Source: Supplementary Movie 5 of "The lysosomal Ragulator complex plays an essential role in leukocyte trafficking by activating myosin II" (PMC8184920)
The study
The authors study leukocyte movement in mouse cells and a human monocyte-like line, and test what Lamtor1, a component of the Ragulator complex on the lysosome membrane, does in it. They delete Lamtor1 in dendritic cells using CD11c-Cre and film the cells on flat surfaces and in three-dimensional gels.

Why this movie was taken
It is the knockout half of a pair; Movie 4 shows wild-type cells in the same assay. Lamtor1–/– dendritic cells grown from mouse bone marrow and treated with LPS (200 ng/ml) are embedded in type I collagen gel (2 mg/ml) on one side of a Zigmond chamber; the chemokine CCL19 (5 µg/ml) is placed in the other side. Filming began after about 20 min of incubation. Single greyscale panel; no fluorescent marker is described for this movie. Images were taken at 1-min intervals; 31 frames, with no clock or scale bar printed. The text does not say which edge of the image faces the CCL19.

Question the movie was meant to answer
How do dendritic cells without Lamtor1 move and change shape, at the front and at the rear, in a collagen gel with CCL19?

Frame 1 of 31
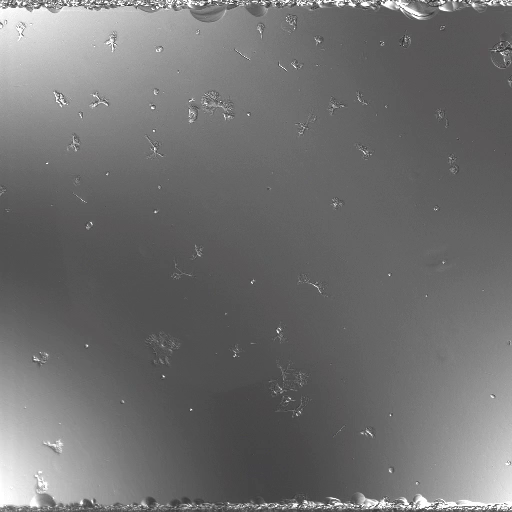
These are LPS-matured dendritic cells, which normally use the chemokine receptor CCR7 to follow CCL19, as they would when heading for a lymph node. In collagen, such cells usually crawl in an amoeboid way: actin polymerisation pushes protrusions through gaps between fibres, while myosin II contraction pulls in the rear and squeezes the bulky nucleus forward. Lamtor1 anchors Ragulator to late endosomes and lysosomes, where it is best known for supporting mTORC1 signalling. Other work on dendritic cells has tied lysosomal calcium release to myosin II activity at the rear. Deleting Lamtor1 therefore tests whether this lysosomal platform is needed to coordinate front and rear, with wild-type cells for comparison in Movie 4.

About 20 minutes into incubation, the knockout cells can clearly still protrude. Many are branched, with two or three arms ending in ruffled or lacy tips, and one in the close-up sends thin processes in different directions. Others are compact or wedge-shaped, and the broad lacy patches are either very spread cells or small clusters. The small round bodies are probably unspread or dying cells. The arms share no obvious common orientation, but a still image cannot tell which are fronts and which are unretracted tails, or whether the cells are responding to CCL19.

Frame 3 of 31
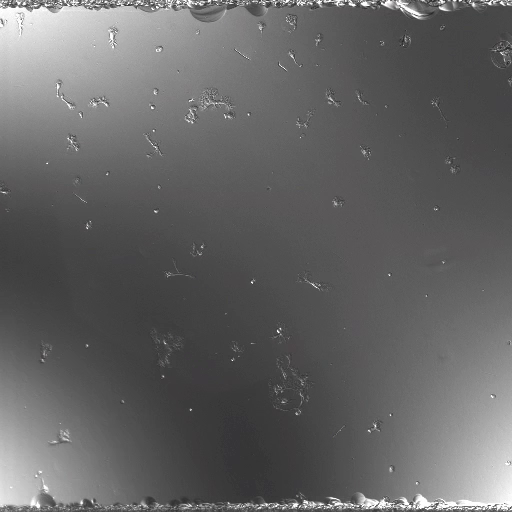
The knockout cells are remodelling their protrusions within one to two minutes, so losing Lamtor1 has not stopped actin-driven extension or all retraction. One three-armed cell has folded its arms into a compact arc, and another elongated cell has drawn into a small ruffled body. The round bodies stay put, so these changes are not gel drift.

Several cells have now polarised. Two previously compact or patchy cells have become a ruffled head with a thin tail, and a cell near the left side has advanced with a knob at its rear. Their heads, and the bodies of a few others, shifted toward the same chamber edge, a first hint of shared direction; whether that is the CCL19 side is unknown. The tails suggest the front is advancing faster than myosin II pulls in the rear, but wild-type cells also form transient tails, so persistence is what matters. One cell has stretched into two lobes joined by a narrow bridge, either a single cell pulled both ways or two cells separating. The large lacy patches rearrange with little net movement.

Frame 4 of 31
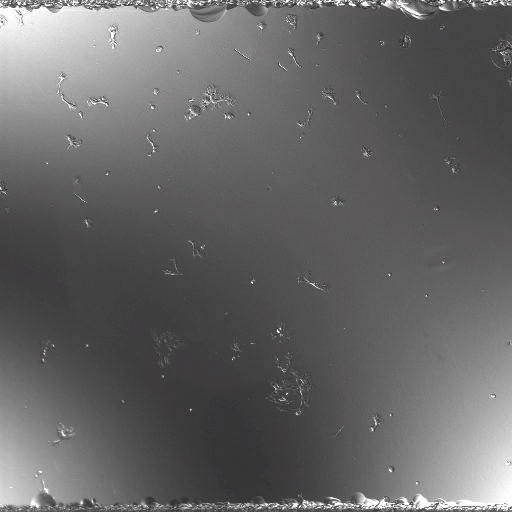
The knockout cells keep polarising toward the same chamber edge as before, but in several the rear lags behind. In the long-tailed cell, the ruffled head moves forward while the tail tip stays anchored. The two-lobed cell stretches further, its leading lobe advancing on a longer bridge; this fits one cell with an unretracted rear, although two separating cells remain possible. Near the left side, the knobbed rear does not move as the cell body narrows to a beaded stalk behind the branching head, so its earlier advance has paused.

Retraction still works in places. The three-armed cell shortens one arm within a minute while another gains a thicker tip, and the cell below the left-hand lacy patch rounds up its ruffled body and thins its tail, drawing it in only partly. Myosin II contraction is therefore probably not abolished but perhaps weak or poorly targeted to the rear, something one minute without the wild-type comparison cannot establish.

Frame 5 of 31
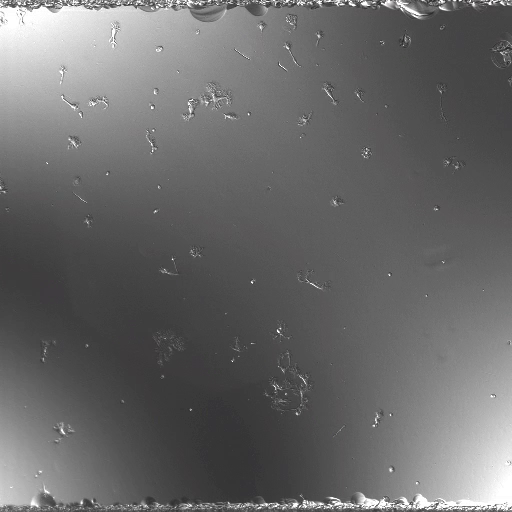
The two-lobed cell from earlier has lost its bridge, leaving two bodies with separate outlines: a small-headed leading body with a short tail and a longer trailing one. Two cells parting now seems likelier than one stretched cell, although a snapped tail would look similar.

Elsewhere, front extension and rear retraction remain out of step. Several knockout cells advance ruffled heads toward the same chamber edge; in one, the tail tip stays put, so the tail lengthens. Actin assembly at the front is therefore working, with release or contraction of the rear probably limiting. The long-tailed cell, however, now draws its tail tip forward, so at least this rear is delayed rather than permanently stuck. Two branched cells also fold their arms into compact ruffled bodies within a minute, showing that strong retraction is possible. The V-shaped cell instead keeps two competing arms. At the large upper lacy patch, a distinct elongated cell has emerged along its margin, supporting a cluster there.

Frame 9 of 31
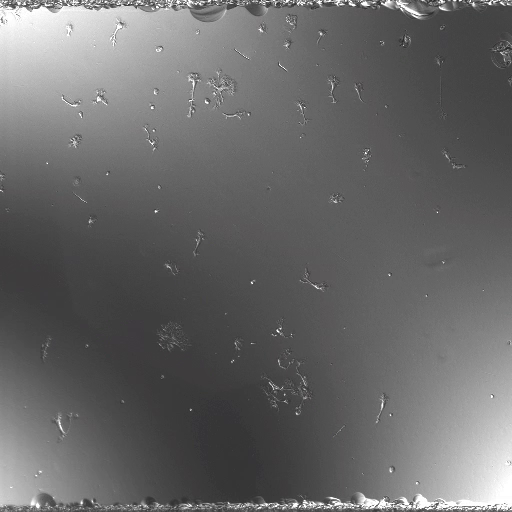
The knockout cells now split more clearly into those that release their rear and those that do not. The cell with the longest tail advances its head steadily toward the shared chamber edge, but its tail tip barely follows, so the tail nearly doubles. Beside the upper cluster, another cell stretches the same way from a nearly fixed rear. By contrast, one tailed cell draws in its tail around frames 7 to 8. The fastest cell, the leading body of the parted pair, travels compactly with its tail pulled in, crossing about a tenth of the chamber in four minutes while its partner stays behind. Losing Lamtor1 therefore seems to leave rear retraction possible but unreliable, perhaps because myosin II is activated too rarely or adhesion and matrix drag overcome it.

More cells polarise along this axis, strengthening the case for chemotaxis. The V-shaped cell resolves its competing arms by collapsing them, while the lowest cell on the left splits its front, leaving a thin strand to the side lobe. The left lacy patch withdraws its trailing lobe into one coherent fan, probably a single spread cell. One rounded cell right of centre instead turns coarsely beaded and from frame 7 leaves a trail of particles; it is probably dying, so its failure to move says little about Lamtor1.

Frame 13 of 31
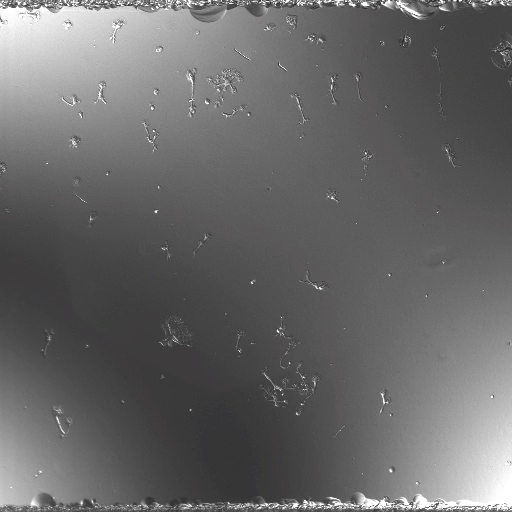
The knockout cells keep pushing fronts toward the shared chamber edge, but front advance and rear release still happen separately. The cell beside the upper cluster extends its head until frame 12 while its rear stays anchored, then the head draws back by frame 13. Contraction therefore works here, but it shortens the front instead of freeing the rear, probably because the rear is the stronger attachment. The longest tail also keeps its tip fixed as its head creeps on; its middle now looks broken or too thin to see. Several neighbours stretch into narrow, rear-anchored cells.

Others do release. One cell in the middle of the chamber extends its head, then pulls its tail forward, making real progress. The lower-right cell does the reverse, drawing in its rear while its front branches and hardly advances.

The lowest left cell partly withdraws its side lobe as its main front extends, so competing fronts can resolve slowly. The left lacy patch gathers into a polarised fan with a ridged rear, further supporting a single cell.

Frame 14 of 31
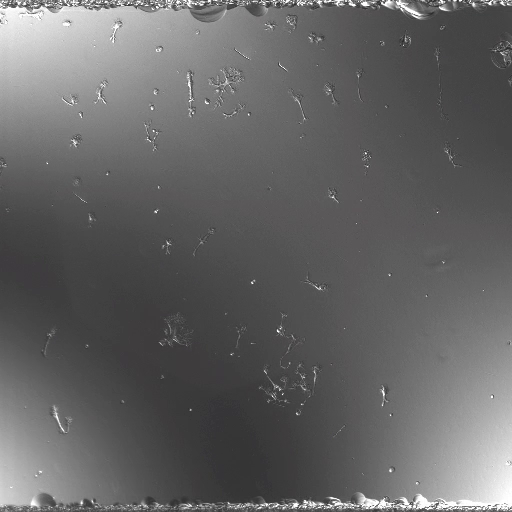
The knockout cells still reorganise their fronts within a minute, but the rear follows in only some of them. The lowest left cell draws in the stub behind its fork, yet its two ruffled fronts persist, leaving it bent into a hook around the junction. Both ends probably keep assembling actin and pulling on the collagen, so the side lobe's earlier withdrawal has stalled. The cell above it resolves a similar conflict, merging a forked front into one head over a nearly fixed tail. The left fan pushes its leading edge on but divides into lobes, while its rear barely moves.

The cell beside the upper cluster withdraws its head further against an anchored rear, and a neighbour to its right does the same, so contraction is again spent on the front. The lower-right cell now pulls in its tail as its front advances, showing that the two ends can still be coupled. The longest tail is visible along its whole length, so it probably had not broken.

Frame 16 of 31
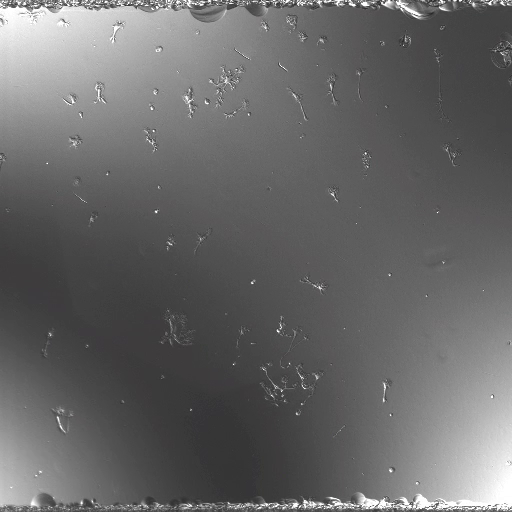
The knockout cells remain good at reshaping their fronts, while several rears stay where they were. In the lowest left cell, the main front broadens sideways until its ruffles meet the side lobe, so the hook closes into a loop. The shared junction at its rear barely moves, and a thin strand still links it to the side lobe. The competing fronts have therefore converged without either arm being withdrawn, probably around intervening collagen; whether their membranes fused cannot be seen. The left fan again splits its front over a nearly fixed rear.

The cell beside the upper cluster shortens further from the head end, and the cluster pulls its broad sheets back into knobbed arms. Strong contraction thus persists, but it is often spent on protrusions. By contrast, the lower-right cell advances its head and tail together, continuing its coupled movement. Near the top, two cells that had come into contact a few minutes earlier part again, so this is a brief encounter and not one cell tearing. The longest tail remains anchored.

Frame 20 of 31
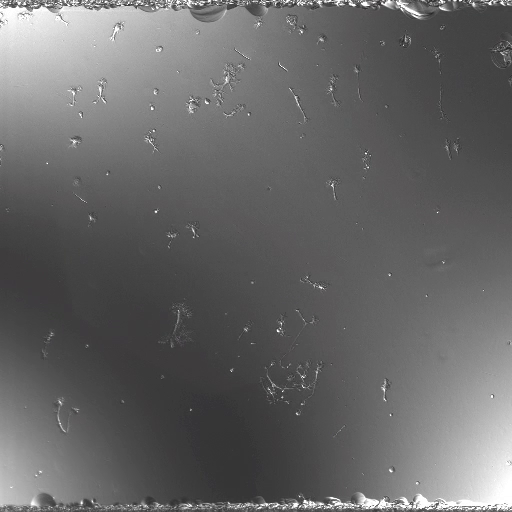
The knockout cells' main weakness still looks like choosing one front and releasing the rest. In the lowest left cell, the main front narrows and pushes forward while the side lobe stays on its thin strand, so the loop reopens over a fixed rear. The touching fronts therefore had probably not fused. The left fan concentrates its advance into one ruffled front on a lengthening stalk, but its lacy rear stays spread in place. Just above the lower cluster, another cell's head advances and forks while its long tail remains anchored.

Some cells still manage retraction. One in the middle of the chamber draws in its tail, becomes compact, then protrudes again from a more forward position. The cell beside the upper cluster collapses into a compact body. Myosin II contraction thus probably remains available but is not reliably coupled to front advance. The longest-tailed cell makes little progress. At the right, two cells that began the movie as separate neighbours and then lay closely joined for about ten minutes come apart into parallel cells, each with its own head and tail.

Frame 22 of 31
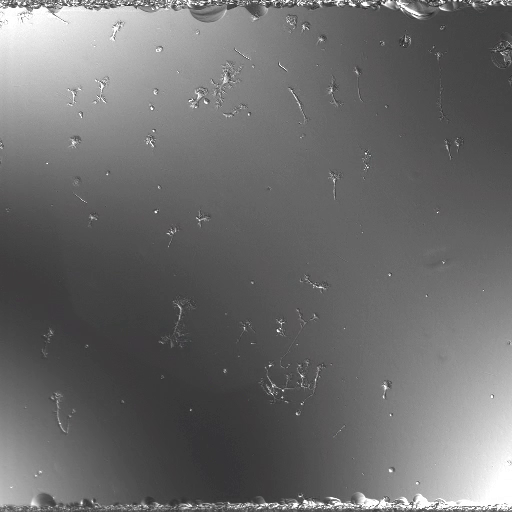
The lowest left cell is finally settling its contest between fronts: the side lobe loses its ruffles, then shrinks to small beads on its strand as the main front advances. One end probably now keeps most of the actin assembly, yet the shared rear junction stays fixed, so choosing a front has not released the rear. The left fan shows a similar mismatch. Its head widens and moves on and its lacy rear condenses into knobbed arms, but those arms remain in place; contraction withdraws the spread margins without freeing the rear's attachment or entanglement in the collagen.

A cell in the middle of the chamber does better, stretching forward and then pulling in its rear within two minutes for real net progress. To its right, another cell's head advances while its tail tip stays put. The compact body beside the upper cluster repolarises, pushing a head forward on a stalk. The longest tail remains anchored, and its stalled head now spreads sideways into two arms; protrusion probably continues there but no longer carries the cell toward the edge. Retraction thus remains possible but poorly coordinated with the front.

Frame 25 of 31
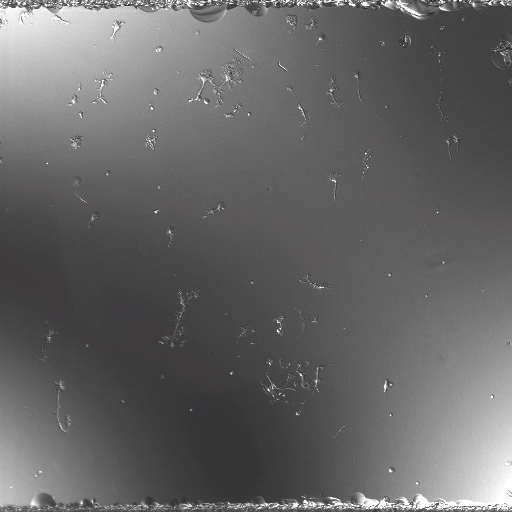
The long-tailed knockout cell just above the lower cluster is still tethered: its tail thins to a faint strand by frames 23 to 25, but the strand runs unbroken back to the cluster and the forked head gains little ground. Cytoplasm is probably draining out of the tail into the head while the attachment itself holds.

Elsewhere too, traction and rear release remain uncoupled. The lowest left cell pushes its main front on and draws its side lobe down toward the junction, resolving its competing fronts while that junction barely moves. The lobe's tip is clumped and ruffled again, so it is probably not fully silenced. The left fan narrows and forks its head on a lengthening stalk over fixed rear arms. The cell left of the upper cluster likewise stretches forward from its anchored rear.

To the right of that cluster, an elongated cell's bulk slides back toward its rear, leaving only a thin front process. Its contraction is thus probably drawing the body toward the firmer anchor. The longest tail stays anchored.

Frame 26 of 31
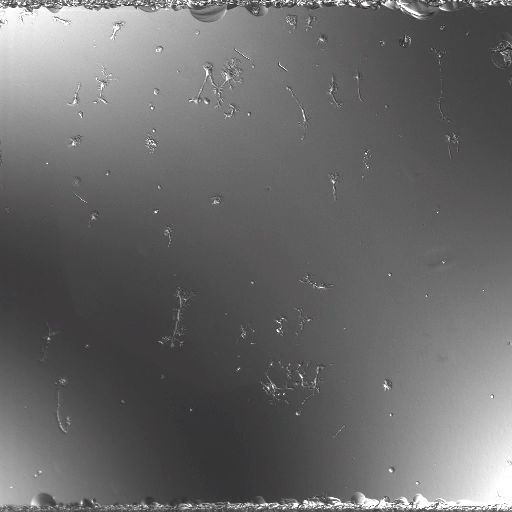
The knockout cells still couple rear release to advance only now and then. One cell in the middle of the chamber manages it: its trailing lobe collapses into the body within a minute while its leading edge edges forward, so contraction produces real displacement. The lower-right cell also contracts, but rounds into a ruffled body and loses its clear front.

The cell above the lower cluster shows no such release; its fine strand still runs back to the cluster.

The left fan draws in one branch of its forked head while short processes appear along its stalk, suggesting actin assembly is not confined to the front; its rear arms barely move. The lowest left cell gains slightly at its head over a fixed junction, and the cell left of the upper cluster stretches further from its anchored base. Fronts can thus consolidate without freeing the rear. Below the small round bodies at the upper left, a cell that had earlier put out long arms is now a coarse, grainy round body, perhaps beginning to die.

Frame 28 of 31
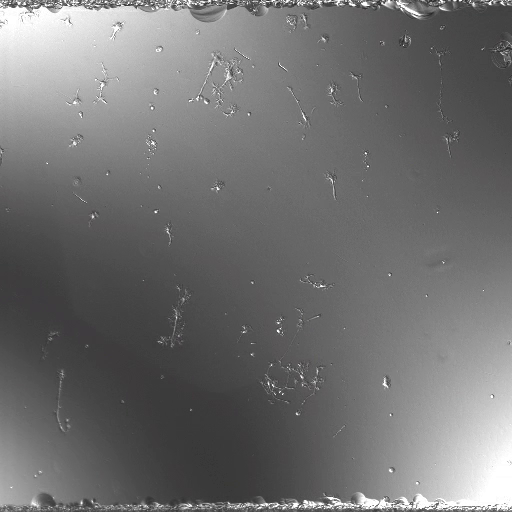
The knockout cells keep building fronts faster than they free their rears, and some now protrude from the wrong places. The left fan's leading head thins while ruffles gather halfway along its stalk, over fixed rear arms. Actin assembly is therefore probably poorly confined to the tip, although bulk shifting back along the stalk could contribute. The lowest left cell narrows its front and advances it over a fixed junction. The cell left of the upper cluster likewise stretches on from its anchored base.

The cell above the lower cluster sends out a sideways arm while its strand still reaches the cluster, supporting persistent anchorage. Near the upper left, an elongated cell instead collapses its front toward its rear.

Coupling still succeeds in the compact cell mid-chamber, which moves its whole body forward. At the right, one of the two parallel neighbours loses its tail while the other keeps its own anchored, so two cells side by side in nearly the same gel can differ in rear release. The grainy cell at the upper left now breaks into scattered particles, as the beaded body right of centre began to do some twenty minutes ago; both are probably dying cells fragmenting.

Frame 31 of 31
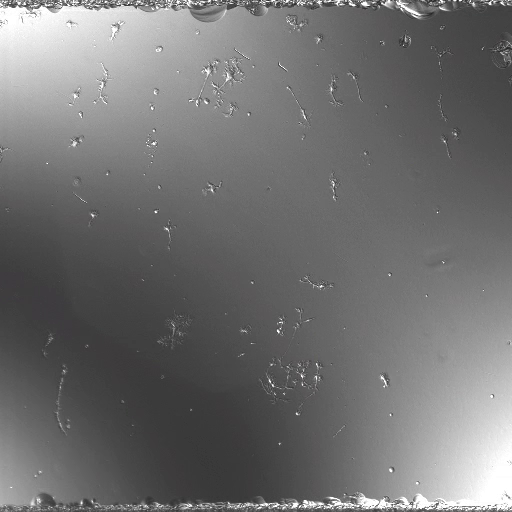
The knockout cells end the movie still able to contract strongly, but often toward an anchored rear. The left fan shows this best: over three minutes its leading head draws back along the stalk while the rear arms hold, leaving a bushy patch and erasing the advance gained earlier. The cell left of the upper cluster likewise pulls its head back toward its fixed base. Myosin II force is therefore probably present, but the front yields before the rear.

The lowest left cell gains slightly at its head on a beaded stalk, with its junction and side-lobe remnant still in place. At the right, the neighbour that lost its tail moves ahead and clear of its partner, which stays tethered. Near the upper right, one cell stretches forward from a stationary rear, while the compact mid-chamber cell loses its simple polarity and sends out several arms. The beaded body right of centre shrinks to a small remnant, supporting death. The longest tail's middle has faded again, which need not mean it broke.

Overall, these cells protrude and orient, but release their rears unreliably. Whether adhesion, myosin activation or both are at fault cannot be judged from this unlabelled movie.

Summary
LPS-matured dendritic cells crawl by assembling actin at the front while myosin II pulls in the rear. From the start (0 min, after about 20 min of incubation), the Lamtor1 knockout cells remodelled branched arms within minutes. By 2–8 min many had polarised toward the same chamber edge, consistent with chemotaxis. Their rears then followed unevenly. The longest-tailed cell nearly doubled its tail between 4 and 8 min; its head stalled from about 11 min and later split sideways, and its tail tip stayed in place to 30 min. The hooked cell settled a contest between two fronts (12–24 min) and kept extending over a fixed rear junction. The fan-shaped cell stretched into a stalk by 24 min, then drew its head back toward fixed rear arms by 30 min. Other cells released their rears, and one mid-chamber cell made clear progress (roughly 16–27 min). Contraction therefore persists, but front advance and rear release are often uncoupled.

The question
At the front, cells without Lamtor1 extend, fork, ruffle and reorient, and most polarised cells share a direction (frames 3–9). At the rear, about ten cells followed from frame 9 to 31 shifted their rears by no more than about 3% of the chamber's width, so they elongated or lost their advance when the head drew back (frames 13–14 and 28–31). A few others did release (frames 8, 13, 22, 26 and 28). The wild-type Movie 4, apparently in the same chamber, shows most migrating cells heading for the same edge, which is therefore probably the CCL19 side. Wild-type tails also hold for minutes, in one cell for about 8 min, but then let go, and at least seven cells carried their rears 12–20% of the chamber's width. Orientation thus seems largely spared without Lamtor1, while rear release is impaired. This is one field per genotype, and myosin II, adhesions and collagen are unlabelled. Related work reports that Ragulator binds MPRIP at the rear, which relieves myosin phosphatase and raises myosin light chain phosphorylation (PMC12152492); this fits but is not seen here.

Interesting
First, contraction sometimes pulls the front back to the rear (frames 13–14 and 28–31). Myosin II may be active but misplaced, or the rear too firmly held. I am confident of the movement but not the cause; imaging myosin light chain with labelled collagen, and blocking integrins, could separate these.

Second, the fan-shaped cell gathered ruffles along its stalk (frame 28). Actin assembly may be poorly confined to the tip, although bulk sliding back is possible. Dendritic cells with the lysosomal channel TRPML1 inhibited also elongate with many branches, whereas blebbistatin gives elongation without branching (PMC12152492), so losing this pathway may do more than weaken myosin. Confidence is low; a live F-actin reporter, compared across genotypes, would test it.

Third, cells differed greatly. Of two neighbours side by side, one dropped its tail and moved ahead while the other stayed tethered (frames 28–31). Two others probably died: one shed particles from frame 7, the other broke up at frames 26–28. Incomplete Cre deletion, different collagen pores or cell health could contribute. The variation is clear, its origin unknown; a Cre-activated reporter, Lamtor1 staining after tracking, collagen imaging and a live death dye would help.

